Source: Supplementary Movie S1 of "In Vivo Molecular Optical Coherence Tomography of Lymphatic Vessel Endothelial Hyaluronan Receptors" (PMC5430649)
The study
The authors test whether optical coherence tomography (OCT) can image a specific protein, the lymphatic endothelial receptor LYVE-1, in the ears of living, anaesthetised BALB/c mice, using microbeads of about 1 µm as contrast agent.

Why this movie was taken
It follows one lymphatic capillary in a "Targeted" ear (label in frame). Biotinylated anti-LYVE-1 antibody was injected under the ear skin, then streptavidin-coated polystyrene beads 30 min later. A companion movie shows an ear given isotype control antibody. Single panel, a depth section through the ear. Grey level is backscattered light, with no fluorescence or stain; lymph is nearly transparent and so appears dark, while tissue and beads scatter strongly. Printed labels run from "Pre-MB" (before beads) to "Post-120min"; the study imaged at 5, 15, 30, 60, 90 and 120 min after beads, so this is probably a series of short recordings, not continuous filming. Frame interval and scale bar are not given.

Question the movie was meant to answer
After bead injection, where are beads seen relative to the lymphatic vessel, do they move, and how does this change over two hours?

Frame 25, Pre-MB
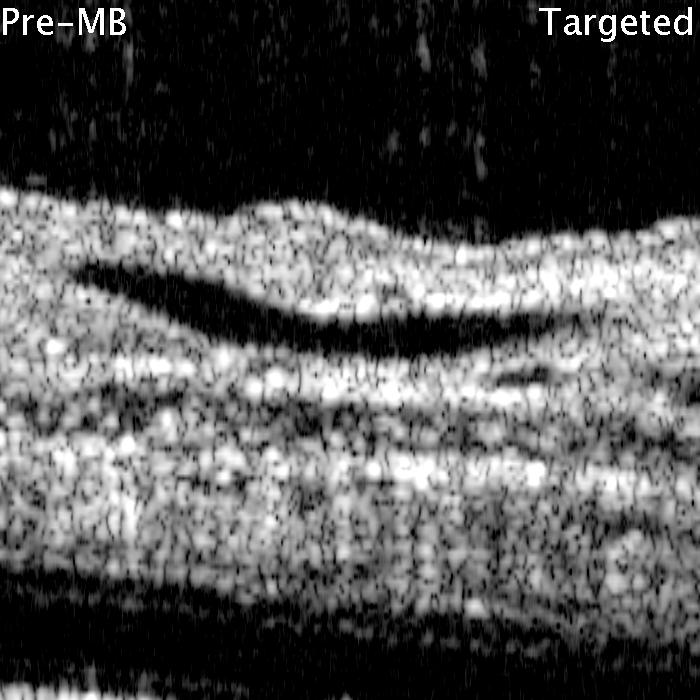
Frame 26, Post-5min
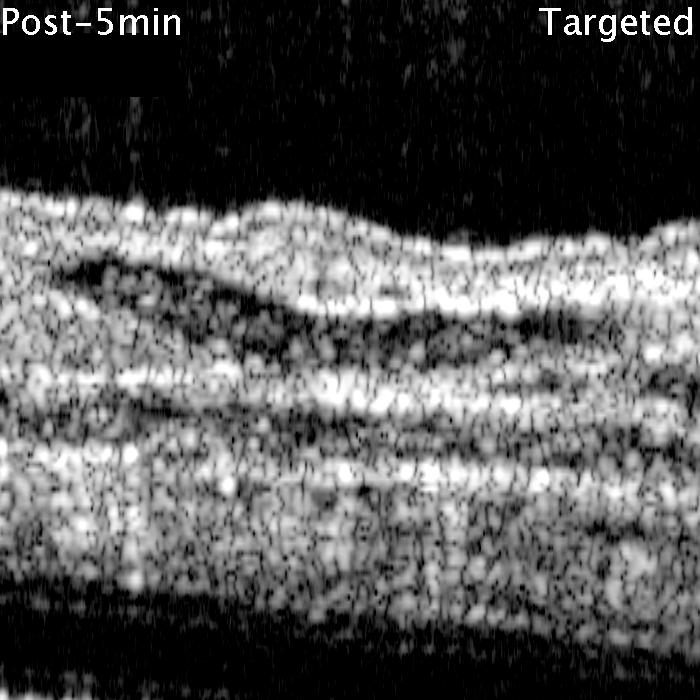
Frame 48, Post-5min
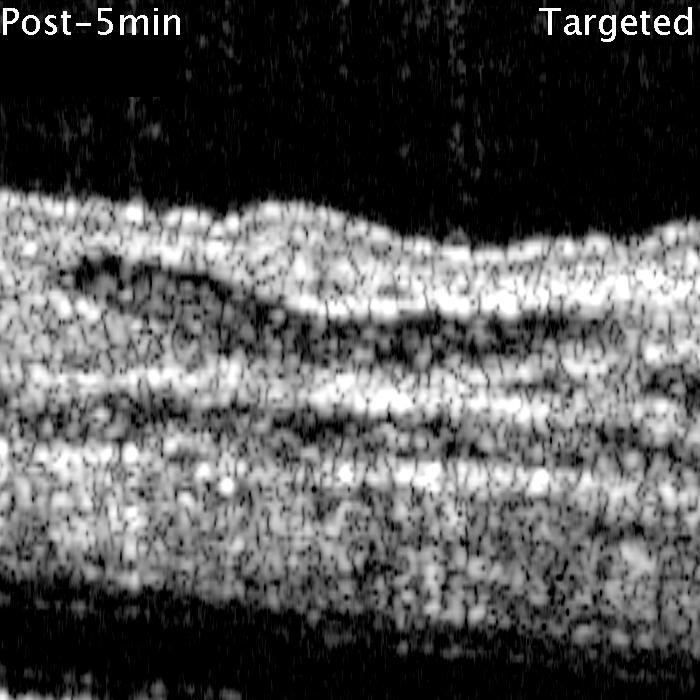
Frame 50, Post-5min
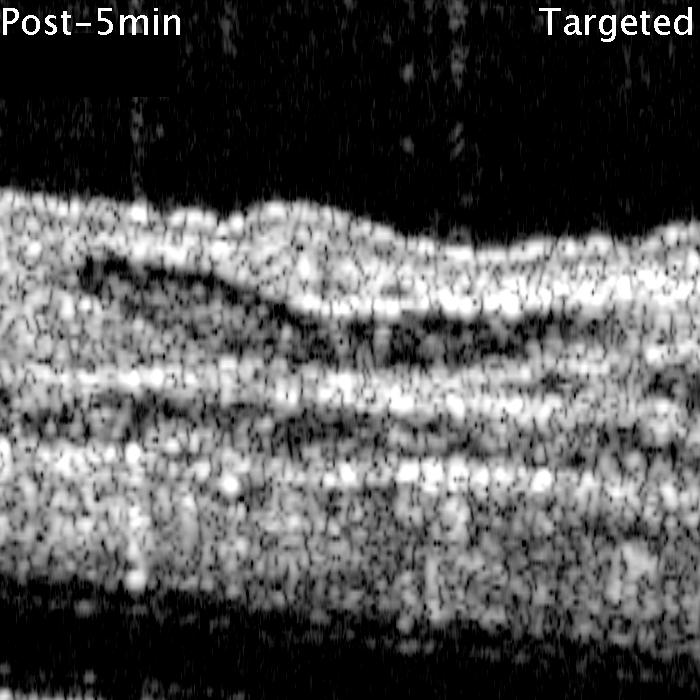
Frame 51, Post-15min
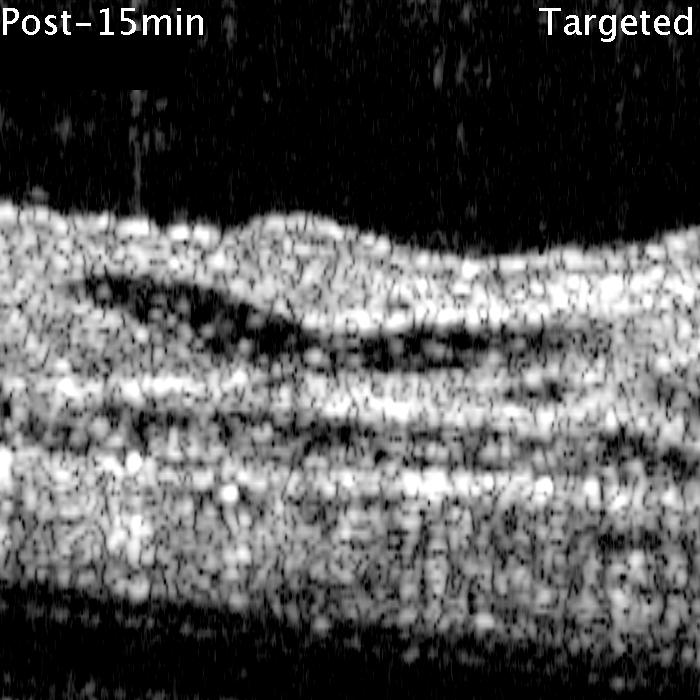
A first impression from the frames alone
The upstream tip stays nearly bead-free while the lumen downstream is full, suggesting two parallel streams. At 5 min the grain flows from the tapered, sloping end toward the straight end. A dark, bead-poor pocket nevertheless persists at that tapered end, and a clearer strip appears to continue from it under the roof. If beads entered through the visible tip, the tip should be as full as the lumen below it. One inference is that clear lymph arrives through the tip while bead-laden fluid joins from an out-of-plane branch or across the deep or side wall. The two would then run side by side with little mixing, as expected for laminar flow at low Reynolds number. This would locate bead uptake, and it would also mean the roof endothelium met fewer beads than the floor, which matters for judging LYVE-1 capture. Partial-volume effects at a tip leaving the section, or a stagnant pocket, are alternatives.

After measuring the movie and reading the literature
Fewer beads beneath one lymphatic's roof and tip
Five minutes after beads were injected into a mouse ear, the beads flowing through one lymphatic capillary were sparse at its upstream tip and just under its upper wall, but beads did pass through both places, and the movie does not show whether clear lymph and beads came from separate inlets.

The test that would settle the inlet question, a fast volume showing where beads enter, cannot be run on one section. What follows concerns one vessel in one 25-frame recording.

Before beads the lumen is uniformly dark. At 5 min a moving grain fills it unevenly. A band under the roof is darker than the centre in 18 of 20 slope columns and 25 of 25 frames, against 0 of 20 columns before beads; the straight part shows it more weakly, 22 of 26 columns. The tip is darker than the core in all 25 frames. So the bead-poor tip and strip are real.

'Nearly bead-free' is too strong. Bright blobs lie inside the tip pocket in 16 of 25 frames, none of 25 before beads. Scatterers there move downstream at 2-4 pixels per frame, above all 200 shuffled nulls; the roof strip moves at about 6, the slope core at 6-8. A stagnant pocket or a wholly clear tip stream is therefore unlikely. Individual beads could not be followed reliably from tip to slope.

The layer is one-sided. The floor band is darker than the centre in only 9 of 20 slope columns, and roof is darker than floor in 19 of 20. That counts against a plain wall layer, although trailing light below the beads may brighten the floor. It would suit settling, but the control vessel at 5 min, barely moving, has no asymmetry (15 of 30 columns). In the control at 15 min, clear lymph enters from one end, goes further under the roof, and makes roof darker than floor in 26 of 31 columns. By analogy, bead-poor lymph layered along the roof is the best reading of the targeted strip, at about 0.45. Whether it comes from upstream washout or a separate branch is untested. The targeted strip does not grow over 25 frames, unlike the control front.

In-plane flux rises about 4-6 fold from tip to slope (my estimate). A branch would do this, but so would a section leaving the tube obliquely, which keeps the single-stream rival at about 0.3. The strip is also near the resolution limit.

The paper does not mention layering. Its Fig 4D plots a contrast-free roof band in an apparently different targeted vessel at 5 min, not in the control, and contrast along part of that roof at 15 min. The nearest paper opened, Doppler OCT of lymph velocity (PMC4932526), covers flow profiles, not bead layering. The practical caution is limited to this vessel: roof and floor may have met different bead numbers.

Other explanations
(1) One evenly laden stream cut obliquely, with the tip and strip being slow near-wall edges: about 0.3. For: tip and roof are slower than the centre; the straight part is slower at both walls; oblique cutting explains the 4-6 fold flux rise; in the control at 5 min both walls are darker than the centre (21 and 19 of 30). Against: no clear floor layer on the slope (9 of 20), and the strip widens down the slope.
(2) Beads settling: about 0.12. For: a 1.09 micrometre polystyrene bead should fall about 10 micrometres in 5 min (established physics). Against: the control at 5 min moves little yet shows no roof-floor asymmetry (15 of 30). Later targeted blocks are mixed: roof darker than floor in 30/40, 28/40, 21/39, 35/42 and 14/31 columns from 15 to 120 min.
(3) Optical artefact alone: about 0.1. For: trailing light brightens the floor and tissue beneath; the strip is near the resolution limit. Against: it needs a bead-poor roof anyway to give a roof darker than the centre.
(4) Stagnant pocket: about 0.03. Against: tip motion beats all 200 nulls.

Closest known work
Nearest opened: PMC4932526 (passages), Doppler OCT of lymph velocity profiles in mouse lymphatics. Same: depth-resolved lymph flow by OCT. Differs: label-free; no bead-poor layer or paired inlets in the passages read. PMC8357335 (opened, passages): micro-PIV in isolated lymphatic vessels, recirculation at valve leaflets. Same: particle tracers show spatially uneven flow. Differs: isolated vessels, valves. PMC5430649 (source, opened): Fig 4D as above. Abstract only: PMC7230295 (OCT velocimetry in channels), PMC9039365 (dermal lymphatic capillary branching and flow). Left as new: a counted, one-sided moving bead-poor layer in one initial lymphatic. No paper on parallel clear and bead-laden streams was found; searches cover titles and abstracts only.

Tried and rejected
My first favoured reading, a plain near-wall layer possibly deepened by settling, was lowered after the wall test: no clear floor layer on the slope (9 of 20 columns) and no asymmetry in the control at 5 min (15 of 30). Seeded bead tracking failed its control: 1 of 7 tracks reached x>135, while frame-shuffled data gave 1-5. Slanted-line scores near the tip beat the 95% null but not every null (3623 v maximum 3436; 3075 v maximum 4636), so passage of individual packets from tip to slope is not proven. Lagged packet correlations were too noisy. Velocities in the control at 5 min and beyond x=555 were unreliable. Pre-bead tip correlations were weak (0.21, 0.16), as expected.

